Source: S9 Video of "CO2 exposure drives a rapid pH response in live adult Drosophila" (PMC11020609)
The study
The authors image a genetically encoded pH sensor, tpHusion, through the ventral abdominal cuticle of living, intact adult female flies exposed to CO2, a common fly anaesthetic. They compare control flies with flies lacking Imaginal disc growth factors (Idgf-null).

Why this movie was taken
It is one of the control recordings (y w;; tpHusion). The sensor is expressed ubiquitously from a tubulin promoter and tethered to the plasma membrane. Green is superecliptic pHluorin, which is brighter at higher pH; magenta is FusionRed, relatively insensitive to pH; the two channels are merged in a single panel. The yellow outline marks the region of main-body follicle cells of an egg chamber where the average intensity of each channel was measured. The fly is glued to a coverslip and slightly flattened in a gas chamber. 100% CO2 is turned on at 1 min and off at 2 min. Confocal, one frame every 15 s, 10 min in total (clock at top left). Scale bar 50 µm.

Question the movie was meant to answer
Does the intracellular pH of follicle cells change during and after a one-minute CO2 pulse, and if so, how and over what time?

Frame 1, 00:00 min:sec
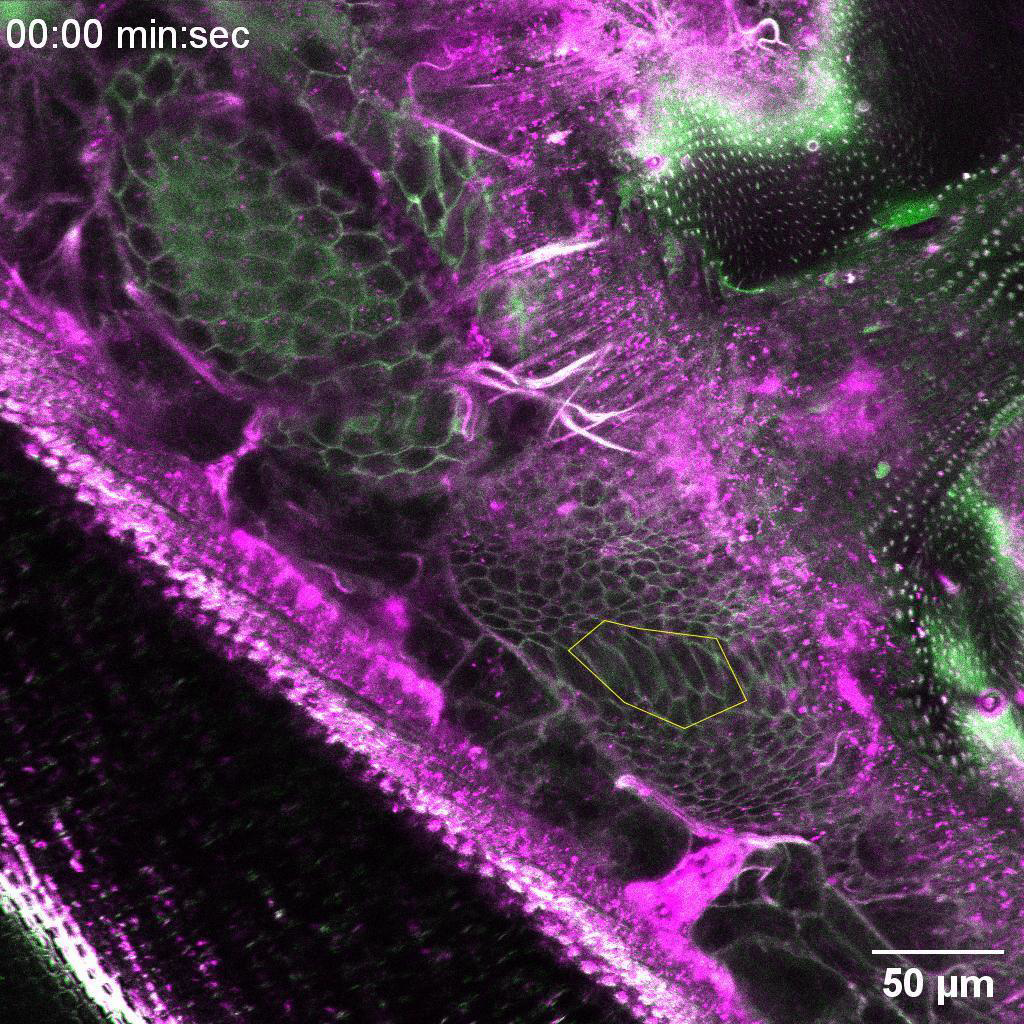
The ovary is being filmed in place inside a living fly, where each egg chamber is wrapped in a single-layered follicle epithelium that supports the germline and later builds the eggshell. Here the sensor, tethered to the cytosolic face of the plasma membrane (PMC7021318), traces that epithelium as a closed honeycomb. The outlined main-body follicle cells look elongated, but only in one band, with ordinary polygons on either side, so the chamber probably moved while the laser scanned it; larger polygonal cells cover a neighbouring chamber. Bright branching threads between the organs are probably tracheae, the air tubes that carry gas from the spiracles to the tissues; the dotted sheet is cuticle with its hairs, whose signal is probably largely autofluorescence.

Cells normally hold cytosolic pH near neutral or slightly above through buffering and membrane transporters that export acid. CO2 challenges this because it crosses membranes freely and hydrates, rapidly where carbonic anhydrase is present, to yield protons and bicarbonate. Protonation dims pHluorin, while FusionRed reports sensor amount and focus, so a fall in their ratio would mean acidification.

The gas is still off, so this is the resting state. pHluorin is clearly detectable along follicle-cell borders together with FusionRed, consistent with a cytosol that is not strongly acidic, although one uncalibrated frame cannot give a pH. The intact cell outlines show no obvious damage from mounting.

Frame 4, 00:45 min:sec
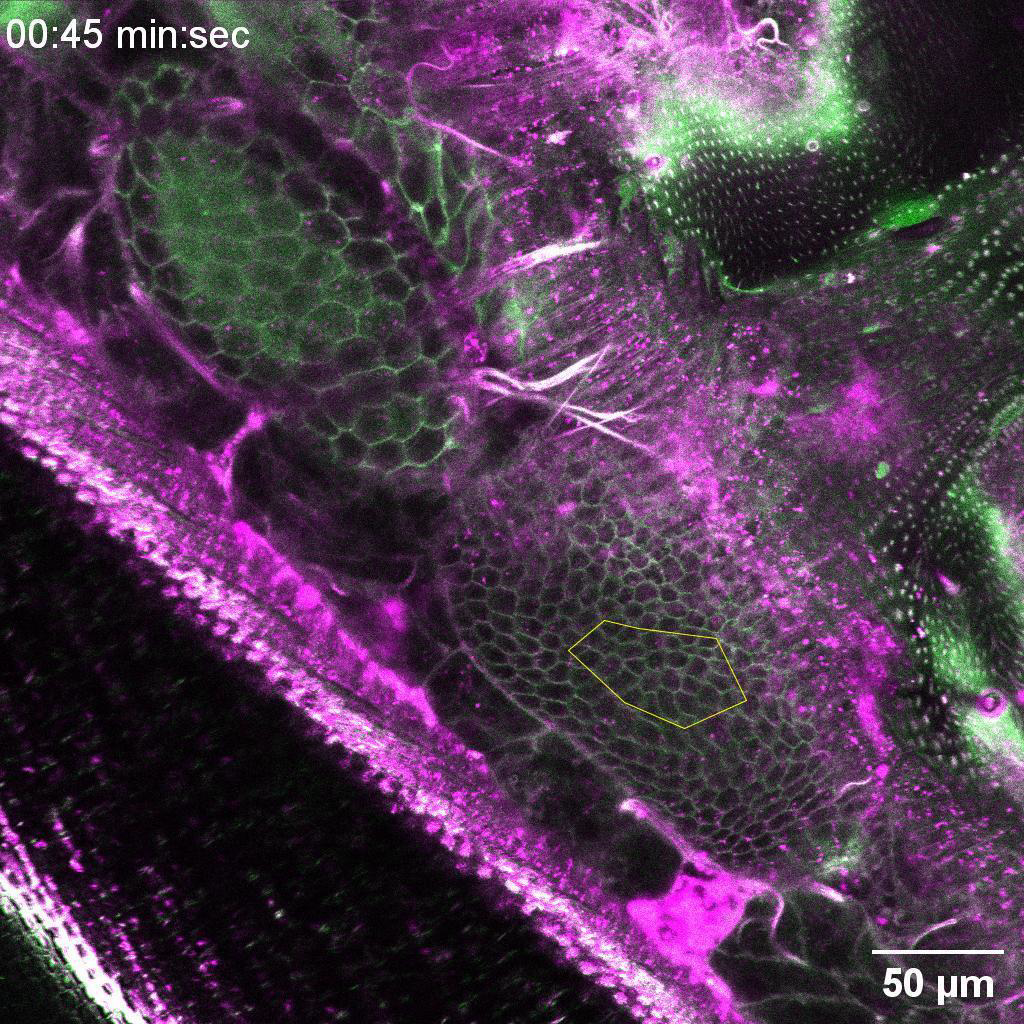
The ovary is alive and contracting before any CO2 arrives: the egg chambers and the tracheal branches attached to them shift from frame to frame, by up to about 10 µm, while the cuticle stays put. The likely motor is muscle of the ovary: both the peritoneal sheath around the ovary and the sheath of each ovariole contract spontaneously in isolated Drosophila tracts, several times a minute (PMC1526757). Contractions of nearby gut or body-wall muscle could add to it.

Such contractions are quicker than the 15 s between frames, so a chamber can move during one scan. Stretched or squeezed bands of follicle cells accordingly appear in different places and are gone in the next frame, far too fast for neighbour exchange or growth, perhaps with some real elastic strain.

The outlined cells keep a steady pHluorin-to-FusionRed ratio, within about 3% of its mean from 00:00 to 00:45, so resting pH shows no drift despite the movement. The contractions provide a baseline for judging whether CO2 also affects muscle.

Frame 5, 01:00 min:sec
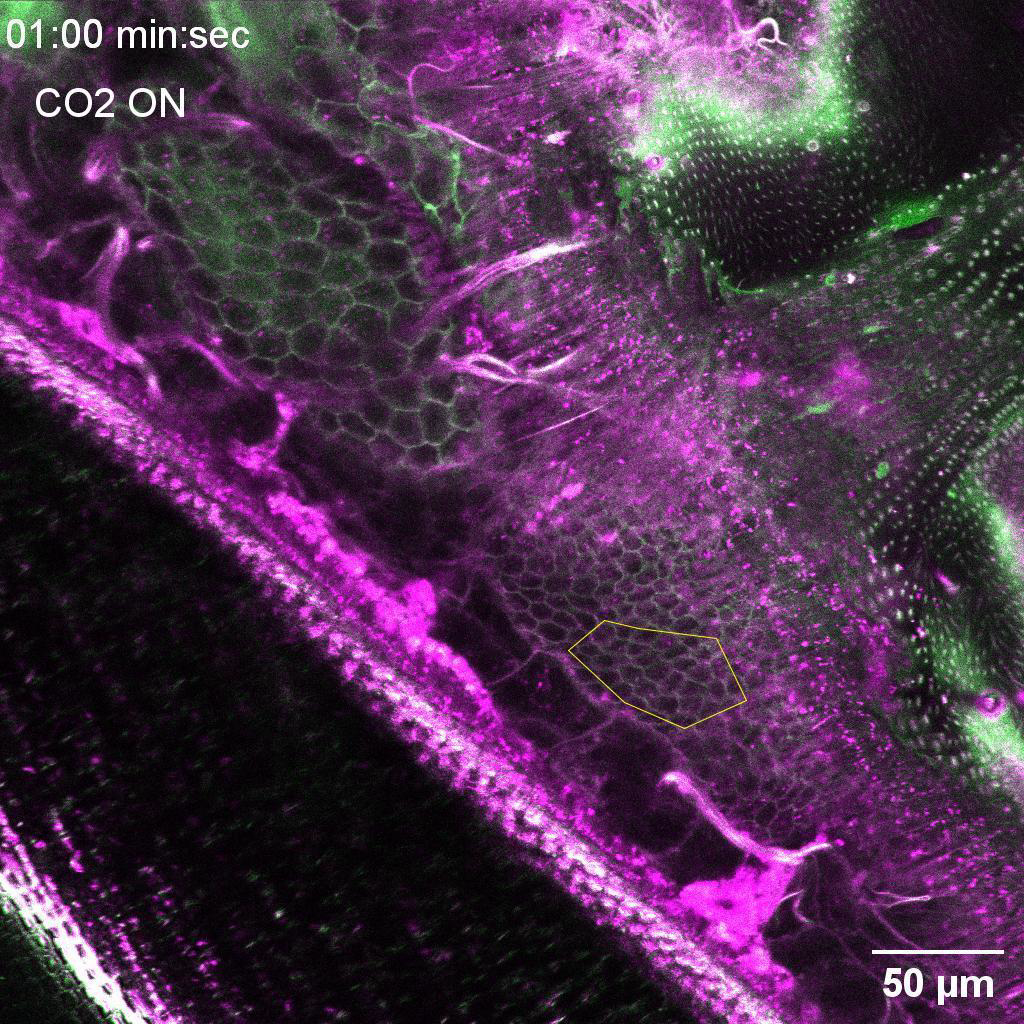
The follicle cells begin to acidify as CO2 arrives. The outlined cells keep their closed honeycomb, but their pHluorin-to-FusionRed ratio is about a third below its resting level, against a baseline scatter of only a few percent, and the neighbouring chamber falls by about a quarter. The cuticle's signal hardly changes, which argues against a general loss of detection.

CO2 could act this quickly because gas-filled tracheae can deliver it close to the ovary, where it enters cells and forms protons faster than transporters can export them. Some of the fall may be apparent: the tissue moved, and more FusionRed-rich haze now lies over the outlined cells. Yet pHluorin on the borders dims too, in both chambers, so a real pH change is the better reading.

The organs also lurch further than in any interval before the gas: egg chambers, tracheae, the body margin and the lumpy FusionRed-rich tissue, probably fat body, are displaced beneath stationary cuticle. CO2 has therefore not yet stopped the muscle, and the timing suggests that the fly may be reacting to the gas, though one event cannot prove that.

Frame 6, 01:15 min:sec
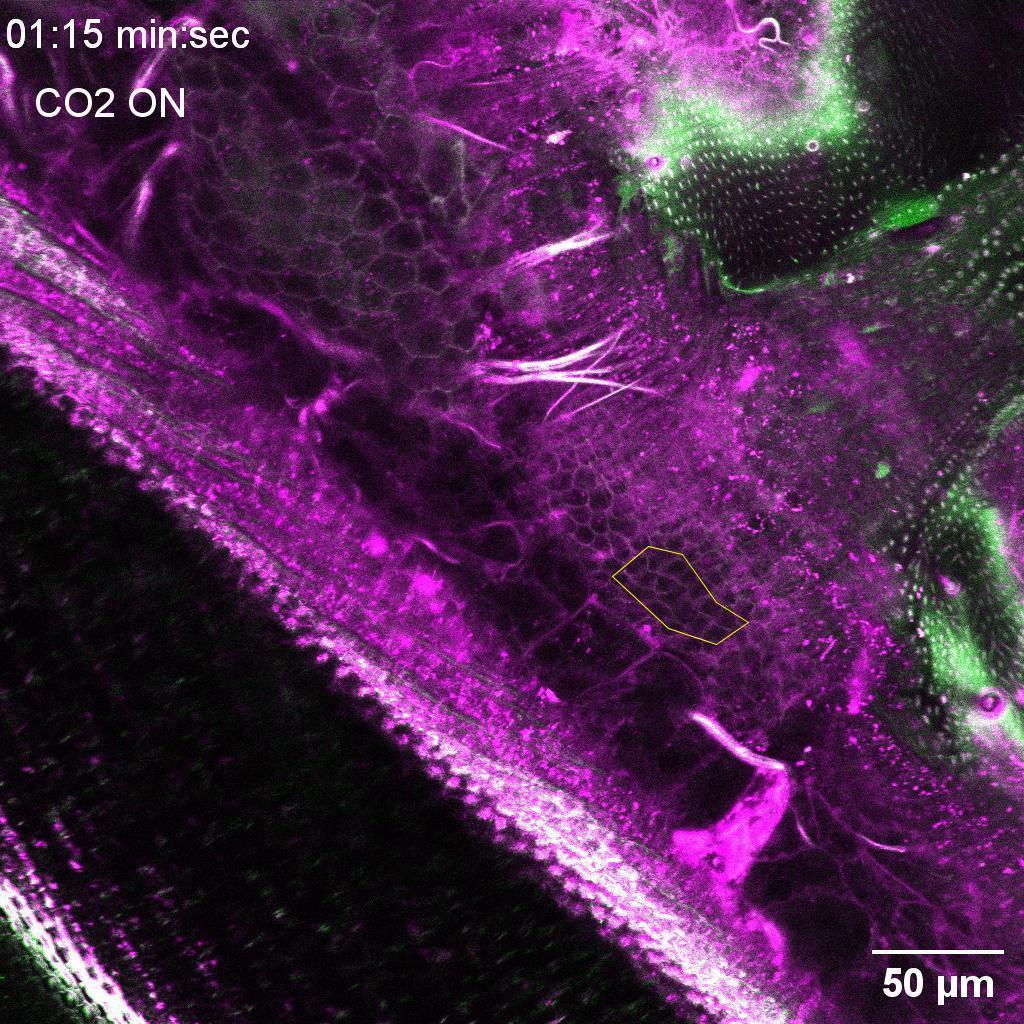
The follicle cells are now clearly acidifying, within about 15 s of CO2 being switched on. Borders in the outlined region have lost most of their pHluorin while FusionRed still traces them, and the larger cells of the neighbouring chamber, along with a thread-like structure beside it, have shifted the same way. This strengthens the provisional reading at 01:00. Focus loss alone would dim both fluorophores, and the cuticle keeps its signal.

A drop shared by several tissues fits CO2 spreading through the tracheae and crossing membranes everywhere, with hydration releasing protons faster than buffers and acid exporters can cope. Intact honeycombs argue against cell rupture or sensor loss.

The organs also moved substantially: the outlined chamber shifted by some 25 µm, fat-body-like lobes were displaced, and tissue along the body margin changed shape, while the central cuticle barely moved. Muscle therefore is probably still contracting, perhaps provoked by CO2, although movement preceded the gas. Fewer outlined cells are sharp, so the size of the pH drop is uncertain.

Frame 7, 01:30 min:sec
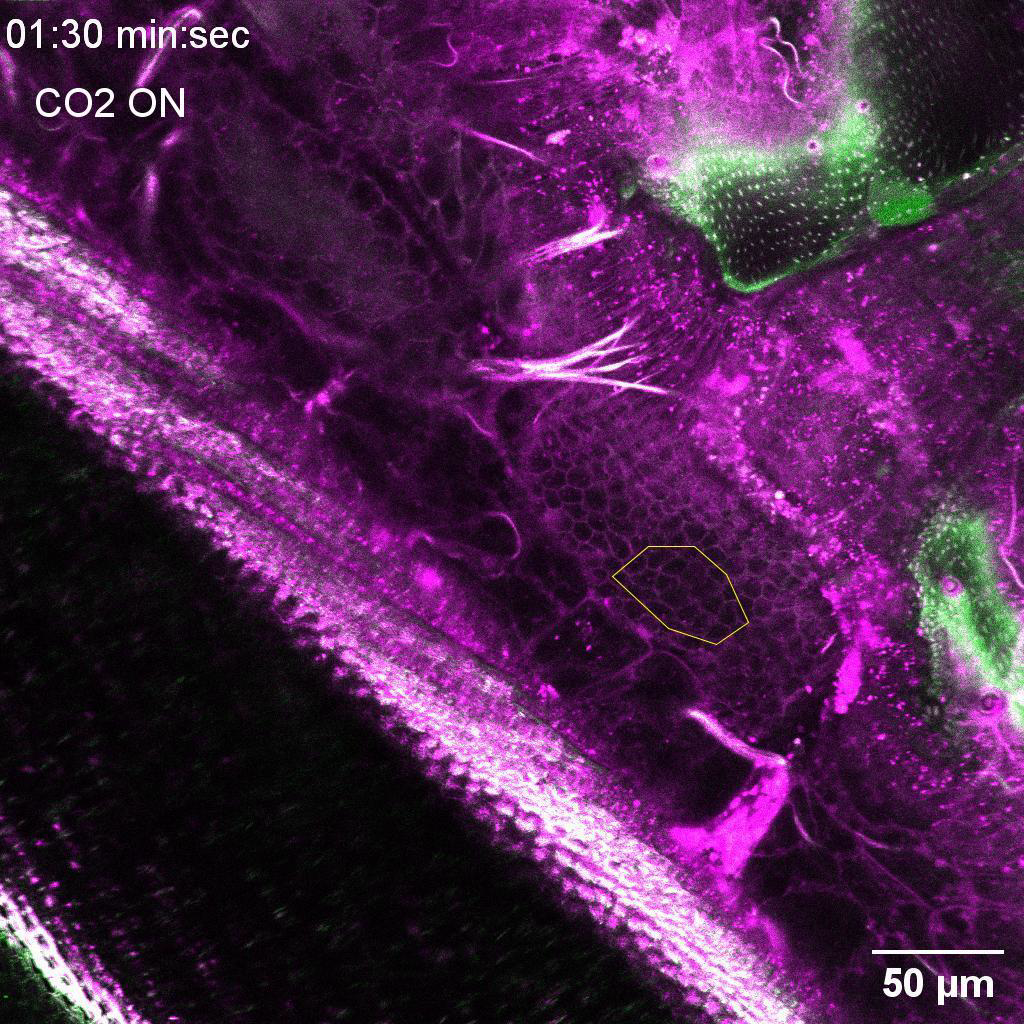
The follicle cells are still acidified, and probably more so, after 30 s of CO2. More of the outlined chamber's honeycomb is now sharp, yet its borders show almost only FusionRed. This weakens the focus explanation, because better-focused membranes should have regained pHluorin if their pH were normal. The neighbouring chamber's cell borders have also lost most of their remaining pHluorin, while cuticle-associated structures stay bright in that channel. Acid loading from CO2 hydration is therefore probably still outpacing buffering and export, with no visible recovery; whether pH has reached a floor cannot be judged, since little pHluorin is left to lose.

The body wall has moved in depth: much of the dotted cuticle has left the focal plane, exposing FusionRed-rich, probably fat-body tissue beneath. A change in abdominal muscle tone or haemolymph pressure could do this. The tracheae and outlined chamber shifted sideways much less than before, perhaps the first sign of muscle quieting, though one interval cannot separate that from a pause between contractions.

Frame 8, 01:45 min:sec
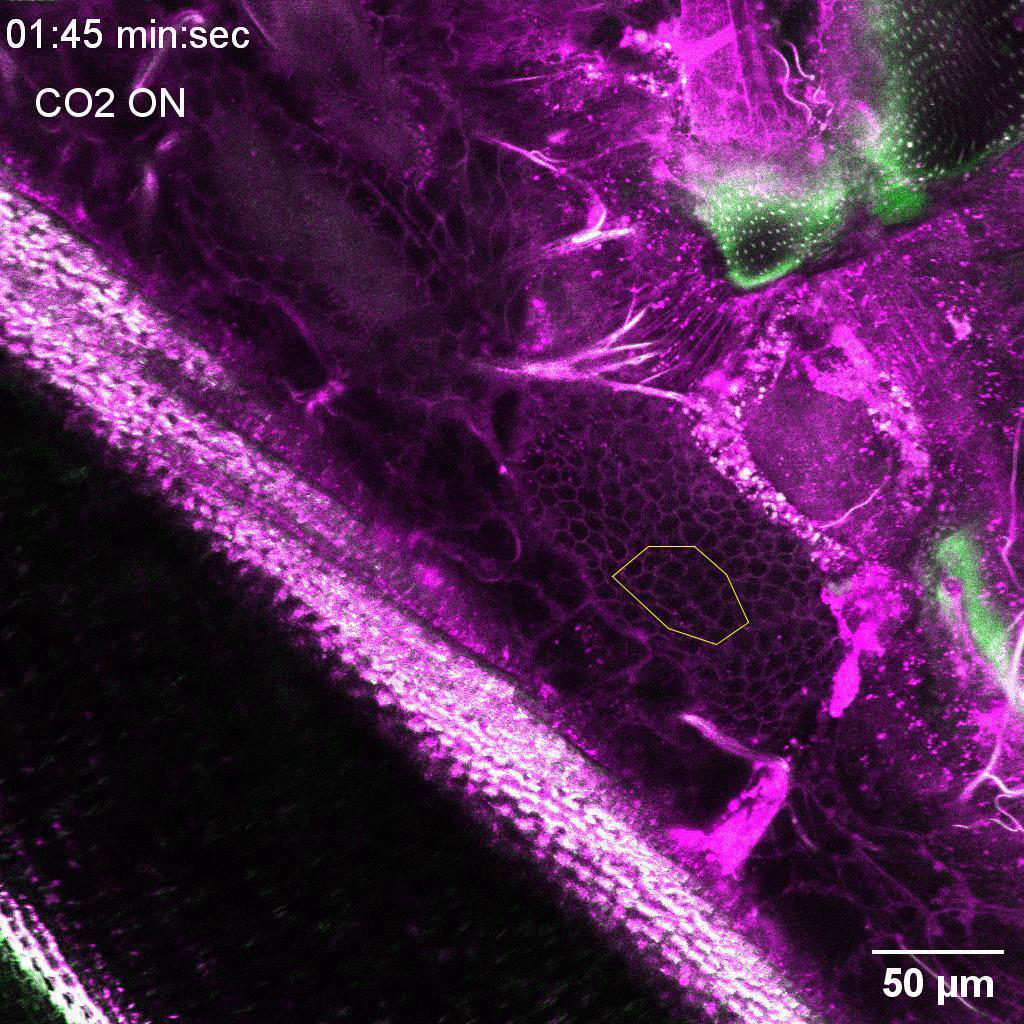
The follicle cells remain strongly acidified after 45 s of CO2, with no sign that acid export is catching up. More of the outlined chamber's honeycomb is now crisp, yet its borders still carry FusionRed with almost no pHluorin, so poor focus is an even less likely cause. The chamber may be at a plateau where CO2 hydration balances buffering and transport, or pHluorin may simply be too dim to report a further fall.

The outlined chamber, its lower attachments and the main tracheal trunk barely shift sideways for a second interval, strengthening the case that ovarian muscle is quieting, as CO2 anaesthesia might produce. The body wall is still moving, probably relaxing or changing pressure: cuticle continues to leave focus, and granular, probably fat-body lobes appear around a rounded structure. Those granules show signal in both channels; because they have only just come into focus and may be autofluorescent, they are not evidence of pH recovery.

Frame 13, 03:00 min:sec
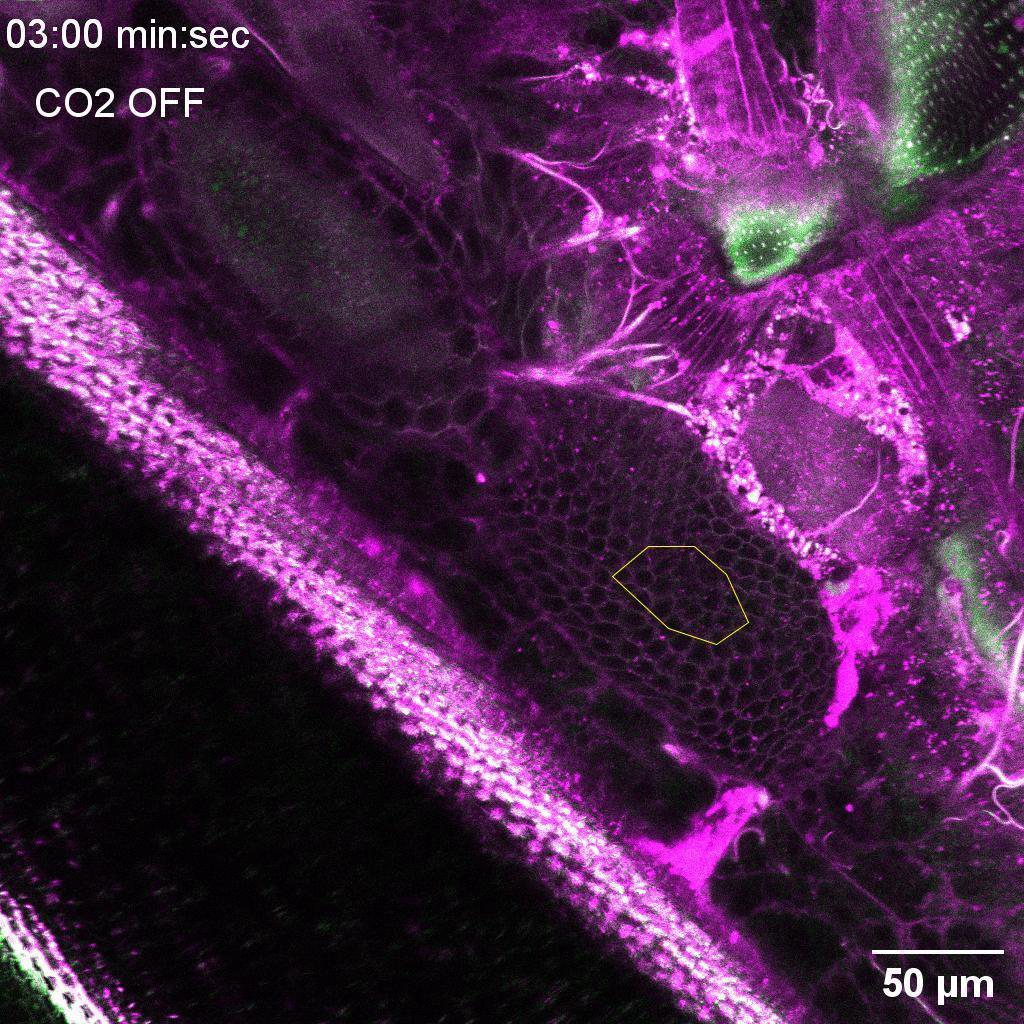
The follicle cells stay acidified as CO2 is turned off, then begin a slow recovery within about half a minute. The outlined cells' pHluorin-to-FusionRed ratio is lowest at 01:45 to 02:00, roughly two-thirds below rest, edges up by 02:15, is clearly rising at 02:30, and has regained about a third of the loss by 03:00, when faint pHluorin is back across the honeycomb. This is far slower than the initial fall. CO2 must first wash out of the chamber, tracheae and haemolymph; as it leaves, bicarbonate recombines with protons, and acid exporters may help. The neighbouring chamber rises too. Signal inside that chamber, which lost about four-fifths of its pHluorin during the pulse, also begins to return, so it probably comes from sensor in or close to the germline rather than only from yolk autofluorescence.

Movement returns in a different form. The outlined chamber is still until about 02:15, then slides steadily one way, by 4 to 8 µm per 15 s and nearly 20 µm in total, as one sheet without reversing. The stillness supports CO2-induced muscle quieting; the slide could be muscle or body-wall tone being restored, or passive settling. It starts together with the first pH rise, whereas reversing contractions have not reappeared, so whether acidity itself holds the muscle still cannot be told here.

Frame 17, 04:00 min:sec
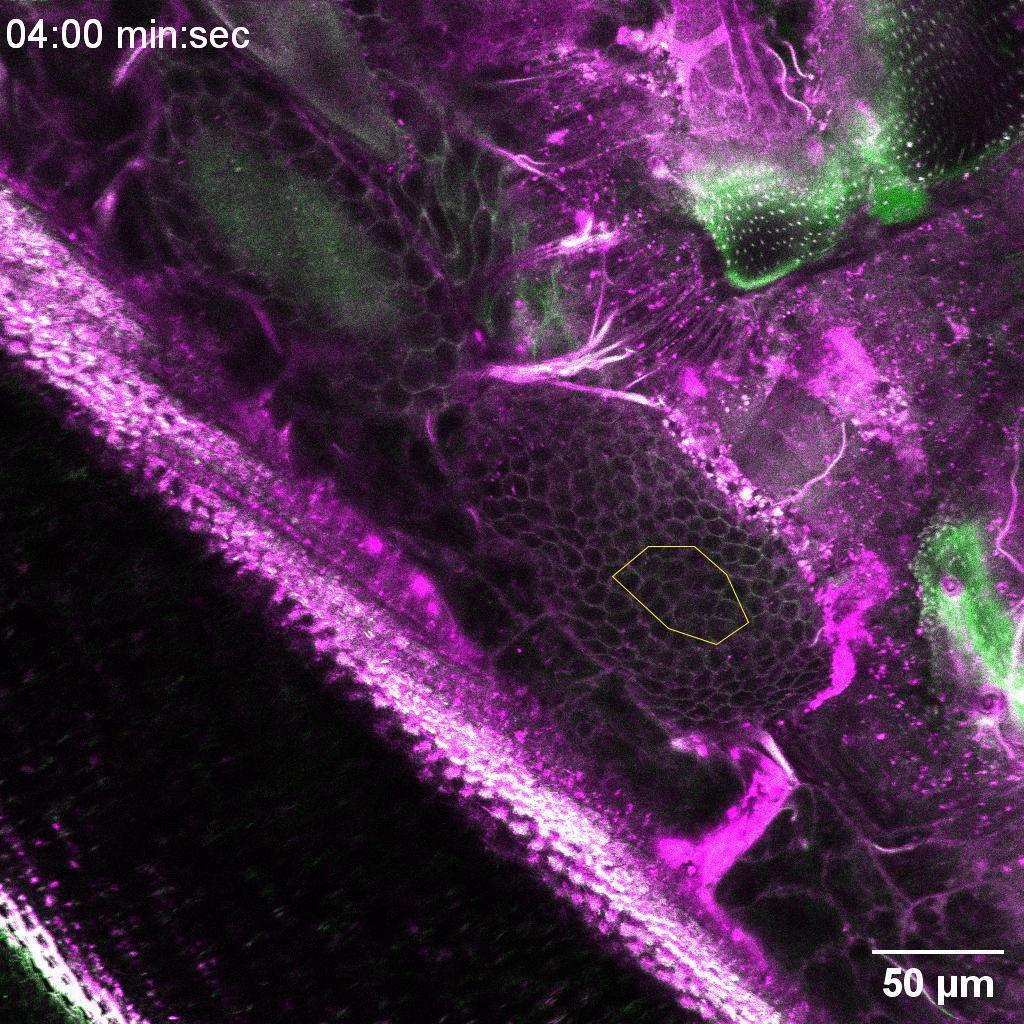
The follicle cells are recovering steadily from the acid load. The outlined cells' pHluorin-to-FusionRed ratio climbs in every frame from 03:15 to 04:00, with the steepest gains before 03:45, and by 04:00 about two-thirds of the loss has been regained. Their borders are then close to neutral in the merge but still below the resting ratio, so pH has not yet returned. The neighbouring chamber follows a similar but somewhat lower course. Onset took seconds but recovery takes minutes, which fits slow CO2 washout driving bicarbonate and protons back to CO2, with acid exporters probably helping. The same honeycomb persists, so the acidification is reversible and not visibly damaging.

The body wall is partly reversing its earlier shift: cuticle returns to focus and fat-body-like lobes recede. From about 03:30 the outlined chamber stops sliding as one sheet: its movement reverses, and its upper, middle and lower parts shift by different amounts, up to about 7 µm. This is probably the first returning contraction. If so, muscle activity resumes well after pH has begun recovering but before it is complete.

